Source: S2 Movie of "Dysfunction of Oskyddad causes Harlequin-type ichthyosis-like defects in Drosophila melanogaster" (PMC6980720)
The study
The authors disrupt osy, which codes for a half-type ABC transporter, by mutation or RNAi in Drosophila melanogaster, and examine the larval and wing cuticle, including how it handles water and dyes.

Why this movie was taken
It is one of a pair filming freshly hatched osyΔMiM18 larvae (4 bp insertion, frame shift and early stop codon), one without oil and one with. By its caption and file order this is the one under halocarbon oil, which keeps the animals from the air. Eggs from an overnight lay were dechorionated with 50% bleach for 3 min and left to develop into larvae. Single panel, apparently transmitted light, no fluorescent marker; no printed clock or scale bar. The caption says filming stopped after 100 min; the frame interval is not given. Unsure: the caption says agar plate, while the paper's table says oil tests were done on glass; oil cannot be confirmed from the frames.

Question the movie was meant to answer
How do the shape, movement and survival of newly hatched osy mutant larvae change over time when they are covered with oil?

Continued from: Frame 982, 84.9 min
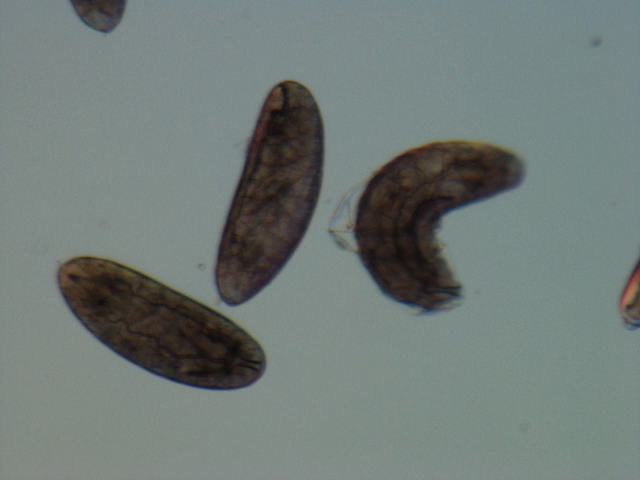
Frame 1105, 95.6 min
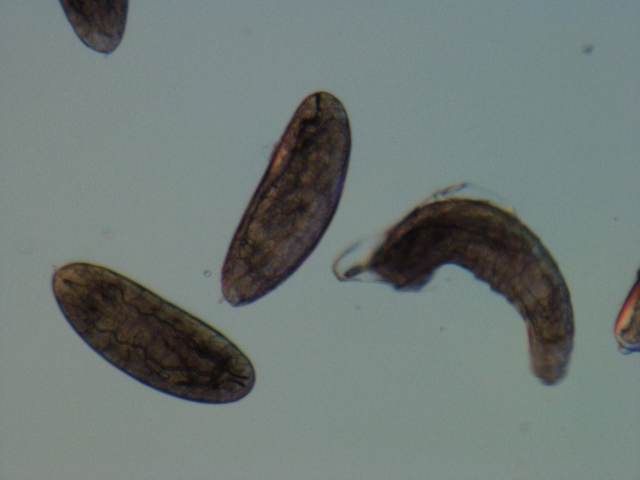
The larva still runs complete contraction-extension cycles at nearly 96 min, so its nerves, muscles and hydrostatic skeleton have kept working for almost the whole film under the presumed oil. It uncurls to a long bow by 90.2 min, is short, stout and dark at 92.0 min, bends the opposite way with a narrow pale head lobe pushed out at 93.9 min, then regains a length beyond its neighbours'. Notches appear on the outer flank when short and on the inner flank when bowed, fitting segmental folding more than fixed shrinkage. Mild water loss cannot be excluded.

From 86.8 min the dark tracheal ends sit inside clear film, which stretches tautly across the inner bend and also tents from the outer flank. The membrane probably tethers the rear, and the tail ends near the closest neighbour again, without lasting progress.

The closest neighbour's embryo squirms almost continuously, with clear gaps opening at its flank and ends, yet its membrane holds. No visible neighbour has hatched.

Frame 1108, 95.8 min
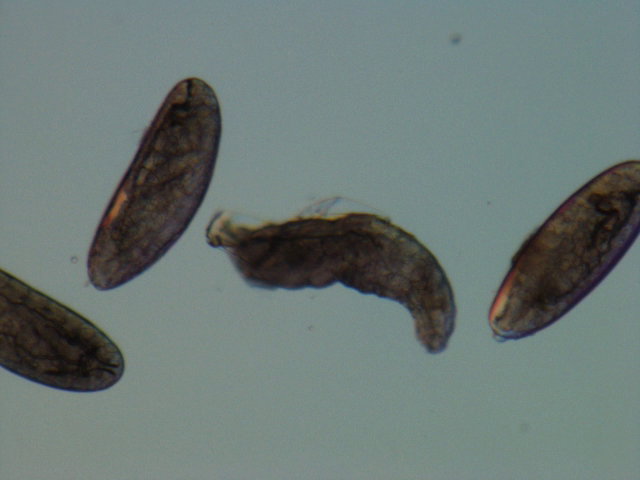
The larva makes another quick stroke within about ten seconds: its body-wall muscles shorten and thicken the trunk from both ends, then the rear half straightens as the body lengthens again, leaving only the front third bent. Muscle contraction and hemolymph pressure are therefore still coupled late in the film, and regained length with a plump trunk argues against collapse. Notches along the inner flank remain, fitting segmental folding, though slight slack cannot be excluded.

The tail is first drawn away from the nearest neighbour, then swings sideways without lasting progress. The clear sleeve behind it goes from an open loop to a crumpled tuft, while film still tents from the outer flank, so the membrane remnant probably still holds the rear.

In the nearest neighbour, the bright gap travels steadily along one flank as the internal pattern shifts, perhaps a contraction wave displacing fluid inside the membrane. The visible neighbours remain unhatched.

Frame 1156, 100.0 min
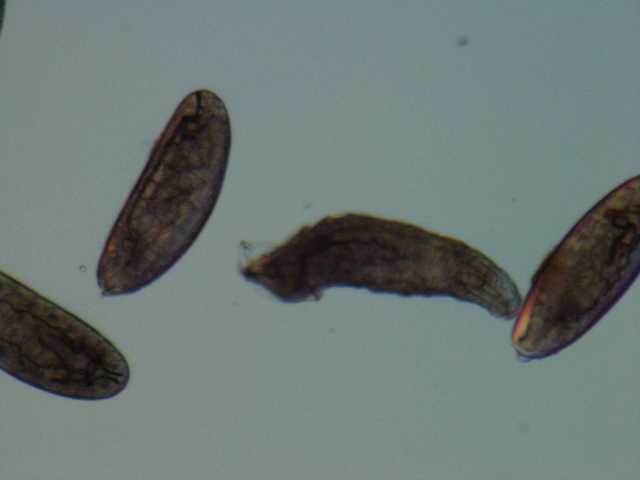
The larva ends the 100 min film alive, with its muscles and hydrostatic skeleton still driving full strokes: it curls into a tight C by 97.9 min, opens, curls again, then extends nearly straight so its head reaches a neighbour. This preserved length and vigour fits oil limiting water loss, but this movie alone cannot show that; it needs the uncovered larvae. The crinkled flanks leave mild slack possible.

The neighbours on either side move together when the larva curls and apart when it extends, by up to about a tenth of an embryo length, even before clear contact. Its strokes therefore probably drag and push the surrounding fluid, consistent with animals loosely suspended in viscous oil. I blamed the membrane for wasted crawling; poor traction may matter as much.

Film still lies over the outer flank at 97.1 min and faintly at 98.4 min, and a tuft trails from the tail at the end, so the membrane remnant is not shed. The neighbours stay enclosed, though the nearest one's embryo still squirms, so survival here rests on one larva.

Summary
A newly hatched larva moves as a hydrostatic skeleton: body-wall muscles squeeze hemolymph to bend, shorten and extend a flexible cuticle, so movement depends on retained water. Through 100 min, one exposed *osy* mutant larva kept this system working. It bent and probed from the start, hooked into a deep J at 16.9 min, and was long with a narrow snout at 45.7 min. By then its centre had moved headward about half an extended body length; it then turned by about 120° by 58.4 min, and later gains and losses cancelled. The compact arch at 79.5 min began opening within about ten seconds. Its greatest extension in each five-minute window stayed near 1.2 to 1.3 times an embryo's length, and its outline area showed no downward trend, so its short forms were contraction rather than collapse. Its tracheae stayed dark, probably gas-filled. Flank roughness came and went, fitting folding, though mild water loss remains possible. The rear seemed to slide in and out of clear film, probably torn vitelline membrane. No visible neighbour hatched, although the nearest embryo squirmed more and more from about 65 min.

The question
The movie answers this well for one larva. It changed shape repeatedly but reversibly, moved vigorously and survived all 100 min, with no lasting shrinkage, collapse or paralysis, although it travelled little. In the companion movie of uncovered mutants on agar, if filmed at the same rate, the exposed larva moves strongly until about 34 min, twitches at 52 min and faintly until about 66 min, then stays still, with a creased surface and a slightly narrower trunk, while a nearby embryo still moves inside its membrane. The contrast fits oil protecting a leaky cuticle from drying, as expected if *osy* mutants lose water rapidly (PMC7423992). However, each movie follows one exposed larva, the substrate may differ, and oil cannot be confirmed from the frames. The role of *osy* still requires wild-type larvae under both conditions.

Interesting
1. The tail alternates between trailing an empty film (26.3, 69.1 min) and being smooth and rounded with film at the head end (28.1, 64.0 min), as if the larva backs into its torn membrane. Hatching may be incomplete through altered cuticle adhesion, bleach or poor traction in oil. I am fairly sure of the film and the alternation, unsure of its cause. Label the vitelline membrane and time its shedding in wild-type and mutant animals, with and without oil.

2. Neighbours have dark tracheae from the start, yet none hatches. The nearest embryo's internal movement rises about fourfold, becoming almost continuous after 65 min, while two others stay quiet. It may simply be approaching hatching; no neighbour visibly hatches in the uncovered companion either, so a delay caused by oil is speculative. Time tracheal filling and embryonic movement to hatching in age-matched animals of both genotypes, with and without oil.

3. Flanks crinkle even during extension (45.7, 100.0 min), yet smooth on some outer bends. This may reflect normal folding, clinging film or slightly low body volume. I am confident of reversibility, not cause. Compare wild-type larvae at matched postures, measure volume in three dimensions, and transfer larvae between oil and humid or dry air.

